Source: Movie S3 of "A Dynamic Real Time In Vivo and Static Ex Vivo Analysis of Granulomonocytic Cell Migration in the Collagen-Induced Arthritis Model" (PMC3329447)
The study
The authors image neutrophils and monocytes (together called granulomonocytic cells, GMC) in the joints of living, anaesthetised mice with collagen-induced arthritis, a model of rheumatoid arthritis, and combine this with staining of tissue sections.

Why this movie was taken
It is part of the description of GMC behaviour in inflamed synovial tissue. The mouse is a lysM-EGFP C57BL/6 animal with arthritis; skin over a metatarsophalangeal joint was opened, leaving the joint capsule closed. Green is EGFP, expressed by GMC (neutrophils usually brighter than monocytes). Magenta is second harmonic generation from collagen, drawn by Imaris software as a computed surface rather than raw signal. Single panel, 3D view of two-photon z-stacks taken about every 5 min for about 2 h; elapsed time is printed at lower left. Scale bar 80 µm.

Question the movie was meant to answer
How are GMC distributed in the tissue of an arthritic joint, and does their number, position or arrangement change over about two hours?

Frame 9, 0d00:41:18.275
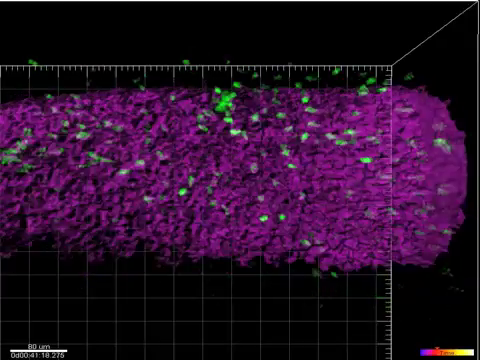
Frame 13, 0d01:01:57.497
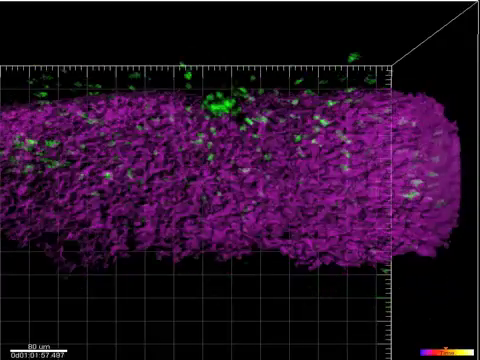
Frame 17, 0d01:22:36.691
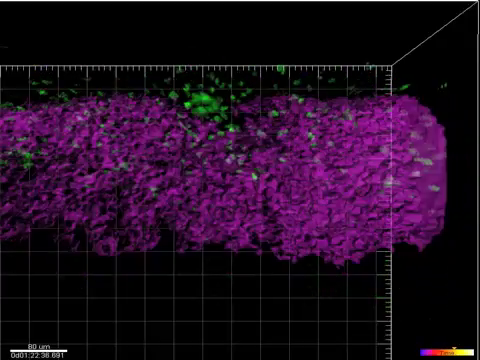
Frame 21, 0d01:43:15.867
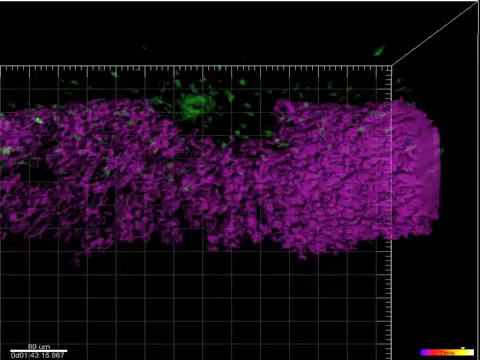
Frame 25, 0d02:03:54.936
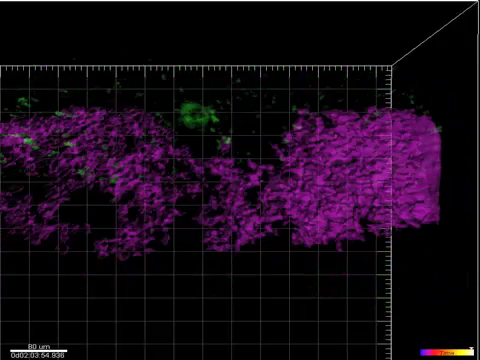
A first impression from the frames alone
A packed GMC focus forms from a few cells within about 10 minutes and lasts to the end. Seen: one bright cell with a dim neighbour at 31 min becomes a knot at 36 min and a packed cluster at 41 min. It stays in place relative to the tissue until 129 min, while most of the infiltrate stays dispersed. Established: neutrophils in other tissues can swarm through LTB4 and chemokine relay. Inference: a very local trigger, such as a dying cell, an immune-complex deposit, surgical or laser damage, or a leaky venule, switched part of an already inflamed synovium into focal aggregation. Aggregation inside tissue already rich in attractants is notable because the local signal must outcompete that background. No trigger is visible.

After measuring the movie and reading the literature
Immune cells pack into one joint spot
In one arthritic mouse joint, white blood cells build up over tens of minutes into one tight clump that lasts to the end of the recording, which is the very event the authors made this movie to show.

Directed recruitment, the core of the swarming reading, is not shown. In this movie cells cannot be followed between stacks taken five minutes apart, and in the high-magnification Movie S4 inward movement was no greater than around random points (3078 links, 57th percentile). A simulation shows the test responds to strong imposed inflow but is weak for slow inflow, and S4 is another cluster that already exists at its start. No trigger, vessel or signal was labelled.

What is seen is sound. In this one event, the focus is the densest spot of the field in 17 of 18 frames from 41 min on, at three thresholds, and in 1 of 8 frames before. Green cover at the site rises from 0.03 to about 0.3 by 26-36 min, jumps to 0.72 at 41 min and is mostly 0.7-0.9 after 57 min. The exception is 46 min, when it drops to 0.27; whole-field green drops too, and a clearer published rendering still shows a knot. Build-up therefore takes tens of minutes, with a steep five-minute step. The focus keeps its distance to the collagen's right end within 14 px while both drift about 40 px, so it probably stays put in the tissue. The field dims greatly, so its late shrinkage means little.

Merely being uncovered is unlikely: collagen cover is intact at the jump, and earlier panels in the more transparent figure show no packed knot. Chance arrival followed by retention remains open, as does laser or surgical injury, which the authors raise for the rise in cell speed.

None of this is new. The movie is titled cluster formation, the text reports stable clusters in arthritic but not healthy joints, Figure 3A shows this cluster, and Figure 4 the mixed cell types in sections. One of three other movies repeats it, S4; healthy S1 has almost no cells, and S2 is a weak test. Figures 2 and S1 do not measure clusters. Zebrafish swarms around one pioneer cell look similar.

What is left is small. Figure 3A labels run about 15 min later than the movie clock, and its two earliest arrows mark cells about 150 µm from where the lasting focus forms. Collagen signal later vanishes nearby, but general signal loss and thresholding can explain that.

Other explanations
1) A pre-existing cluster drifting into depth or uncovered: about 8%. For: the field drifts and the surface recedes. Against: magenta cover beside the focus is 0.89-0.94 in frames 7-9 and falls only from about 67 min; the more transparent Fig 3A panels that I match to frames 4 and 7 show no packed knot at the site. Raw stacks would be needed to exclude it. 2) Chance crowding of random walkers: about 5%. For: no net inflow in S4, and other discs reach 0.46 early on. Against: densest in 17 of 18 frames. 3) Random crawling with retention, cells arriving by chance and staying: about 25%; fits the absent inflow in S4 and the paper's finding of prolonged residence of EGFPhigh cells; not tested here. 4) Exit from one vessel as the supply route: about 25%; overlaps with the others; no vessel tracer. 5) Laser or surgical injury as trigger: cannot be ranked; the authors raise minor damage to explain the speed rise. 6) Rendering or saturation merging nearby cells: blurs outlines and probably contributes to the frame 10 dip; under 5% as the whole account. Rivals 3-5 concern cause and can coexist with a real gathering, so the numbers do not sum to 100.

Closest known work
PMC3329447 (source, opened): the same event, titled, described and figured. Same: formation, stability, absence in healthy joints. Left over here: an onset curve for one event, the 17 of 18 count, and the arrow/time mismatch in Fig 3A. PMC8298094 (Isles 2021, opened passages): in zebrafish, a single rounded pioneer neutrophil becomes the centre of a persistent swarm growing for at least 1 h; similar sequence, but another species, a tail wound, and the pioneer is tracked there, which I cannot do. PMC7372224 (Poplimont 2020, opened passages): laser-wound clusters by about 20 min in zebrafish, with radial speed and calcium/LTB4 mechanism measured; similar time scale, but I found no inflow in S4 and have no mechanism. PMC11493610 (review, opened passages): swarms in more than 30 inflammatory conditions, transient or persistent, with persistent ones displacing collagen fibres. PMC7417741 (search listing only, not opened): intravital synovial imaging of CTLA-4 Ig.

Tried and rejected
Radial inflow in Movie S4: no inflow above random centres, in two runs. In a check single bins were higher (for example 0.68 ± 0.30 at 100-140 px, frames 1-17, and 1.14 ± 0.44 at 180-220 px, frames 18-34) but others were zero or negative, so I do not select them. Positive control used simulated walkers, not a real swarm; mean real steps of 4.4-4.8 px against an 11 px linking limit, so fast cells are missed. Landmark tracking by one long cell failed after frame 9; replaced by the right end of the collagen. Mean colour excess was distorted by the magenta overlay before the cluster formed; mask fraction used instead. S2 density maxima (0.45-0.63) are comparable to or above early S3 values, but spheres inflate them, so S2 neither supports nor excludes clusters. Searches for swarming in arthritic joints listed no other film of cluster formation in synovium, but covered titles and abstracts only. The Toxoplasma lymph-node swarm paper was not returned.

